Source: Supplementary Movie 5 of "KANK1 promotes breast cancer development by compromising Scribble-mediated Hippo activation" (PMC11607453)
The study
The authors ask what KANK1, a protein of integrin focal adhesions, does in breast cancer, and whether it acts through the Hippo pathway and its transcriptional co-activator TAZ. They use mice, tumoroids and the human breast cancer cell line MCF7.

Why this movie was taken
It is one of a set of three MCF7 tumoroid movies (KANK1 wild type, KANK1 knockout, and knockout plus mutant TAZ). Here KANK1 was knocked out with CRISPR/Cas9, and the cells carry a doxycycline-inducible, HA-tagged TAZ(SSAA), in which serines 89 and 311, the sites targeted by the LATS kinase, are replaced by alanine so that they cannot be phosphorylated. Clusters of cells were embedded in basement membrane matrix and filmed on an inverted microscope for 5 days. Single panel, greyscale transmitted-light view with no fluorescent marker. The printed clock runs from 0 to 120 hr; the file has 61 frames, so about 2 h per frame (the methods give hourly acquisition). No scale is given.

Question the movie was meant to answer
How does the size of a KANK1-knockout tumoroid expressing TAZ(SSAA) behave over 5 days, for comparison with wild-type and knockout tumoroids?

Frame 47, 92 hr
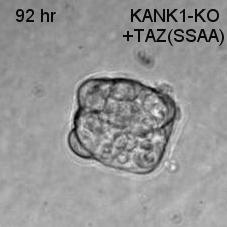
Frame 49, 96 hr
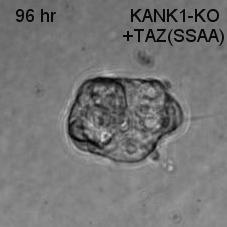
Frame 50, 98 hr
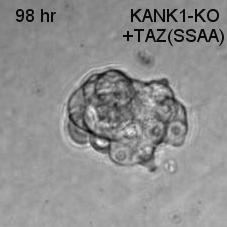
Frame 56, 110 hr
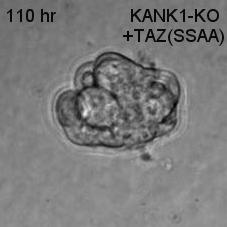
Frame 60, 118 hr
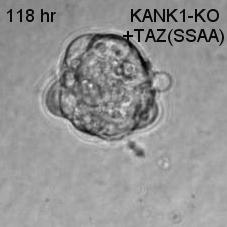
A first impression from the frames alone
Smooth, rounded caps recur on the leading side, suggesting lobe-led collective movement. Seen: a smooth, rather featureless cap or cell-sized lobe sits on roughly the same flank at 92, 98, 102, 106, 108, 110, 112 and 118 hr, beside broad pale caps on the leading side at 120 hr. It is thin or unclear at 96 and 116 hr. No filopodia or strands are resolved at this front. The notes treat each lobe as transient, but the recurring site suggests polarity. Known: collective amoeboid movement with rounded, contractile fronts has been described for other cell clusters under confinement. Inference: cortical contractility may drive advance by such lobes, in place of or alongside integrin traction. Out-of-plane cells could look similar.

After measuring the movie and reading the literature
Bulges do not mark a moving cluster's front
One cluster of breast cancer cells moving through gel repeatedly bulges on its left side, but only 7 of 46 bulges point straight along its path and their positions do not detectably predict its next move, so they look more like loosely held surface cells than a front that drives the movement.

First, what cannot be tested: this is one cluster, one focal plane, one frame per 2 h, with no marker of contractility or adhesion and no inhibitor. Mechanism is out of reach. What can be tested is whether smooth rounded caps sit at the front of the moving cluster and foretell where it goes.

The caps are real. From 92 h the outline becomes lobed, and a cap sits on the left or lower-left in 13 of 15 frames.

The left side is not the front over the whole period. Gel specks show that the gel itself drifts up and left, mainly early. After correction the cluster still travels about 43 pixels up-left between 92 and 120 h. Left caps lie a median 61 degrees off that path, and a comparable group lies on the opposite, right-rear flank. Of 46 marked bulges, 7 point within 30 degrees of travel, 17 lie to the left of it and 14 to the right rear. The first reader saw one half of a two-sided pattern.

Bulge positions do not detectably predict the next 2, 4 or 6 h of movement (p 0.36, 0.62, 0.50), though the same test finds lobes planted at the front. Evidence the other way is weaker but present. Bulges in the front half slightly outnumber the rest (28 of 46, p=0.18). From 106 h, 15 of 27 lie within 60 degrees of travel, yet the per-frame test is p=0.74; at 92-104 h only 2 of 19 do. Left caps alone are borderline at 4-6 h (p=0.09). Pooled tests ranged from p=0.009 to 0.30 but treat bulges in one frame as independent. A lobe at 80-82 h did point along later travel.

Some bulges show a nucleus-like ring, and overlapping dark arcs suggest rounded masses above and below one another. The simplest inference is a loosened aggregate whose surface cells bulge on both flanks while it moves by an unresolved means.

The single wild-type and knockout MCF7 movies stay near-round and move less. The paper measures only area; its Supplementary Fig. 13b prints this cluster's shift and lobed outline without comment. Whole organoids moving and reshaping in Matrigel are already described in chicken intestine.

Verdict: caps confirmed; leading position not confirmed; lobe-led drive not supported. What remains, one cluster that became lobed and travelled, is a separate observation.

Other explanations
1. Lobe-led collective amoeboid movement (about 12%). For: rounded surfaces, no visible strands, more forward lobes at 106-112 and 120 h, left-only p 0.09, the 80-82 h lobe. Against: 0 of 19 lobes within 30 deg of travel at 92-104 h, two-sided distribution, no all-lobe prediction. Fifteen frames at 2 h spacing could miss a weak or fast link.
2. Most caps are only cells above or below the focal plane (about 12% as sole cause). For: overlapping dark arcs, grey featureless caps. Against: lobes extend the sharp outline at 108, 112 and 118 h. No 3D data, so cannot be excluded.
3. Dying or swollen cells or blebs (about 8%). For: clear empty sphere at right at 118 h, debris near the cluster. Against: nucleus-like rings in other lobes. No death marker.
4. Stage or gel drift makes the travel (about 3%). For: gel specks drift the same way overall. Against: 4-11 px of drift in 92-120 h against about 50 px of cluster movement.

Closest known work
PMC6514079 (opened), nearest: chicken intestinal organoids in Matrigel, about 10% move at 10-20 um/h; movers reshape quickly and are often elongated, static ones more spherical; ROCK inhibition does not abolish movement. Same: whole cluster moving and reshaping in basement membrane gel. Differs: tissue, no KANK1 or TAZ, no lobe-front claim in passages read.
PMC12442610 (not opened, abstract): RAB5A fluidises breast carcinoma spheroids and drives active wetting. PMC5354266 (not opened): liver cancer cells turn amoeboid in organoids. PMC4328143 (not opened): single-cell stable-bleb migration.
A paper on collective amoeboid movement of confined clusters is recalled from memory; searches did not return it, so it is only a lead.
Left as new: nothing for the lobe-led claim; only that one KANK1-KO + TAZ(SSAA) cluster became lobed and travelled.

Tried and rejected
Pooled-lobe permutation (p 0.009, 0.30, 0.047): lobes in a frame are not independent; automatic outlines took in debris and failed at frame 53. Repairing or dropping frame 53 did not change the per-frame result. First outline too loose because of halos, so eroded. Background block registration unreliable; single specks tracked instead. Hand marks were made by one observer, not blind. Tests needed but not possible: 3D imaging, minute-scale frames, myosin/actin/adhesion reporters, ROCK or myosin inhibition, further TAZ(SSAA) clusters.

